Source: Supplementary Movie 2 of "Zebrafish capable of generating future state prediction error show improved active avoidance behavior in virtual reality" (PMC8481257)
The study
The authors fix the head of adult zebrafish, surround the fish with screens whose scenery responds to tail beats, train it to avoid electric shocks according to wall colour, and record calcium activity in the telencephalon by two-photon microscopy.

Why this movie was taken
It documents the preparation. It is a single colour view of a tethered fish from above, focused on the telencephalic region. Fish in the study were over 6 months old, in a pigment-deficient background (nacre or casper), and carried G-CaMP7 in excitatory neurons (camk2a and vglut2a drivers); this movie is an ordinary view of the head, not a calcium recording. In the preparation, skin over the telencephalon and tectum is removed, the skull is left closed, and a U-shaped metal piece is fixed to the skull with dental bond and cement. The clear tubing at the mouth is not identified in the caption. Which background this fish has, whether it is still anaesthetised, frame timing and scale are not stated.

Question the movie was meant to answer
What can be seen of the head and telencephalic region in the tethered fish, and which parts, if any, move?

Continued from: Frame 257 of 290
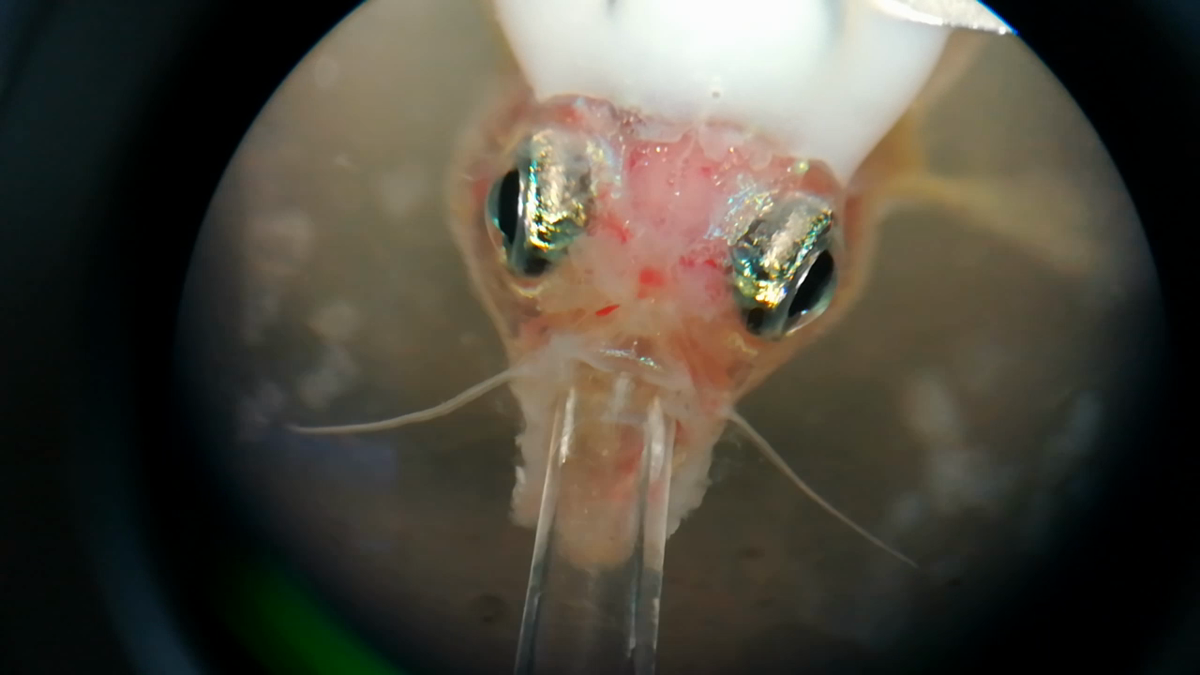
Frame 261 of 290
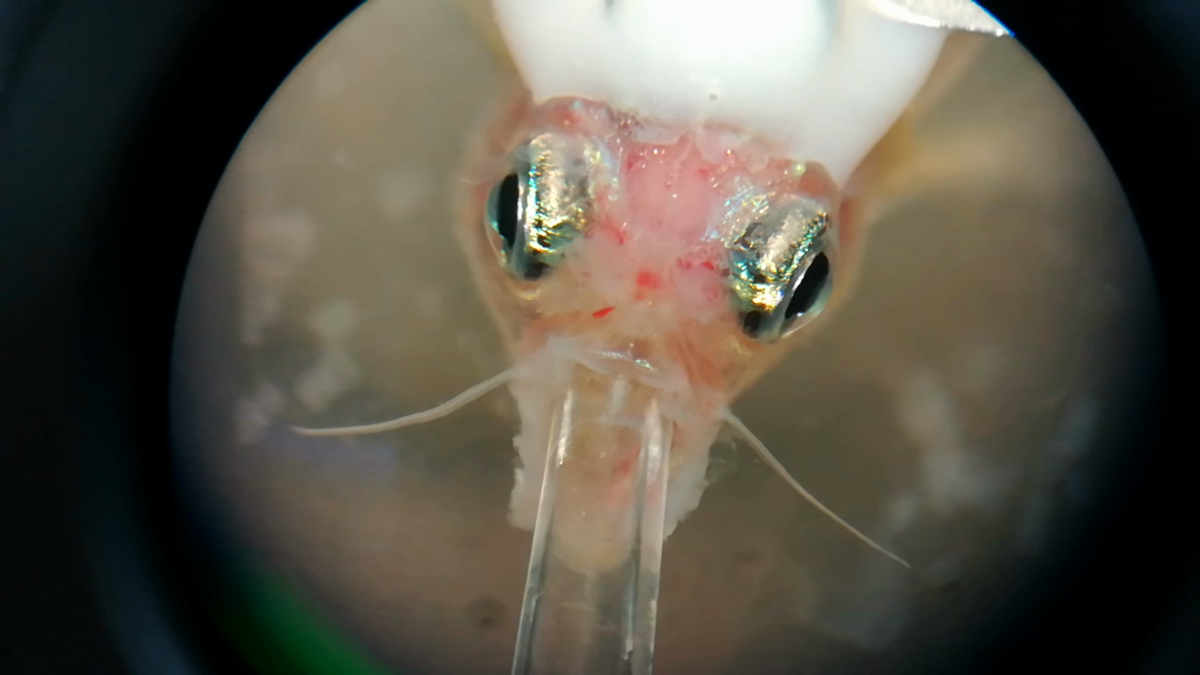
The fish releases the pectoral fin it had been holding forward, so that hold was a brief pause within the stroke and not a new resting posture. The more visible fin swings from its partly spread, headward position to point outward, then closes into a rearward-angled blade within about two to three frames, probably as abductor tone drops and the adductors take over, with elastic recoil possibly helping. By the end it blurs and broadens again beside the cement, which may be the start of another stroke, but its direction is not yet clear. The opposite fin is too hidden to time.

The cheeks stay wide at first, draw in as the fin folds, and begin to swell again as it blurs, with the barbels following, so one breath nearly completes at the familiar spacing. The last small displacement carries tubing, cement and head together, and the skull roof over the telencephalon does not visibly slip within its mount. Neither eye clearly rotates.

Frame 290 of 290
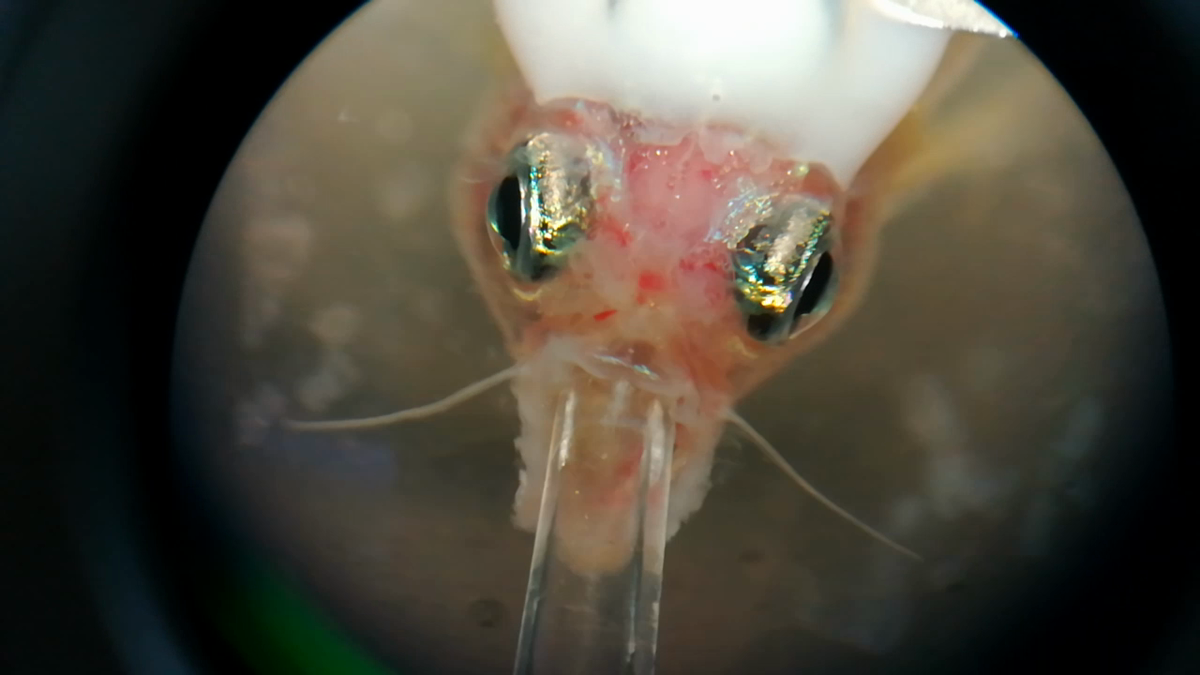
The fish ends the movie still beating its pectoral fins steadily, with four more full strokes that argue against fatigue or deepening anaesthesia. The more visible fin opens forward into a fan with separated rays and folds to a rearward blade each time, at intervals of seven to eight frames. The near-identical fans suggest a repeated motor pattern, probably alternating abductor and adductor drive. The opposite fin shows beside the cement roughly midway between these fans, while this one is folded, so the two sides are probably alternating, although most of that fin is hidden.

The cheeks and barbels go through about six breaths at the usual spacing and end wide, so the faster respiratory rhythm continues beside the fin rhythm without being locked to it.

Both eyes keep turning slowly, by another 2–3°, past the position they held before the first saccade: the eye on the fin's side toward the tail, exposing less pupil, and the other toward the nose, exposing more. Decay of the holding drive alone should stop at rest, so slow tracking of moving scenery or a shifted resting position may add to it.

The skull roof, cement and tubing shift slightly together. Fins, eyes and face move throughout, while the bone over the telencephalon shows no visible slip; brain motion beneath it cannot be judged here.

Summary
The fish's skull is fixed by cement while its soft face, eyes and pectoral fins remain free. Its cheeks swell and narrow throughout with great regularity, about 62 breaths at one per 4.6 frames, carrying the barbels at the corners of the upper jaw. This fits a buccal and opercular pump driven by a hindbrain rhythm, although pulsed tubing flow could contribute. The breath spacing shortens only slightly, from about 4.7 to 4.5 frames.

The fins move in episodes, probably through alternating abductor and adductor muscles. Two forward strokes without a wide fan come at the start (near frames 10 and 20) and isolated fanned strokes near 58 and 92, with rests between. After about 60 frames at rest, beating begins at 152 and continues to the end, with fans mostly six to thirteen frames apart and short pauses around 183–188 and 193–197. Fans open at many phases of the breath, so breathing does not visibly pace them. This activity makes deep anaesthesia unlikely but does not exclude light sedation.

Both eyes make saccades: two large ones (151–153 and 210–212, about 4–8°) and a small one (238–239, about 2°). All go the same way, with the eye on the visible fin's side turning toward the nose and the other toward the tail. Slow drift back follows each.

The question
Largely answered at the surface. The pale skull roof between and behind the eyes is visible with little dark pigment (frame 1), but the telencephalon beneath it cannot be resolved. The cheeks and barbels move, as do the pectoral fins (blade at 88, fan at 170, blade at 235) and both eyes (compare 150 with 154, or 209 with 213). Snout tissue ahead of the eyes flexes with each breath. The telencephalic skull roof shows no detectable movement at the breathing rhythm and does not visibly slip in its mount; slow shifts carry the whole head, so the mount or view moved. Brain motion under the bone, very small displacements and focus changes cannot be judged, and the tail is not in view.

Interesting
First, the saccades and the fins are linked in time. The first saccade falls within a frame or so of the start of the sustained fin bout, and the other two also accompany strokes. Larval zebrafish usually make saccades together with swim bouts (PMC7618497), so a shared command for gaze and swimming is plausible in this adult. Confidence is moderate for the first event and low for the others, because strokes are then frequent. Eye, fin and tail tracking over many saccades would test it.

Second, the eyes trace a sawtooth: fast turns one way, slow drift the other. A leaky oculomotor integrator produces such drift in larvae in the dark (PMC5050213), but here the final drift passes the starting position, which leak toward rest does not explain. Optokinetic slow phases, driven by scenery moving outside this view, could. I am confident of the pattern, not its cause; filming in darkness and with still scenery would separate these.

Third, the opposite fin often appears about midway between this fin's strokes (263–290) but nearly in step at others (212, 252–254). Adult zebrafish are reported to hold the fins out during slow swimming, without the strong left-right alternation of larvae (PMC4097112), so alternation in a fixed fish would be notable and may reflect attempted turning or balance. Confidence is low because that fin is mostly hidden; high-speed filming of both fins would test it.

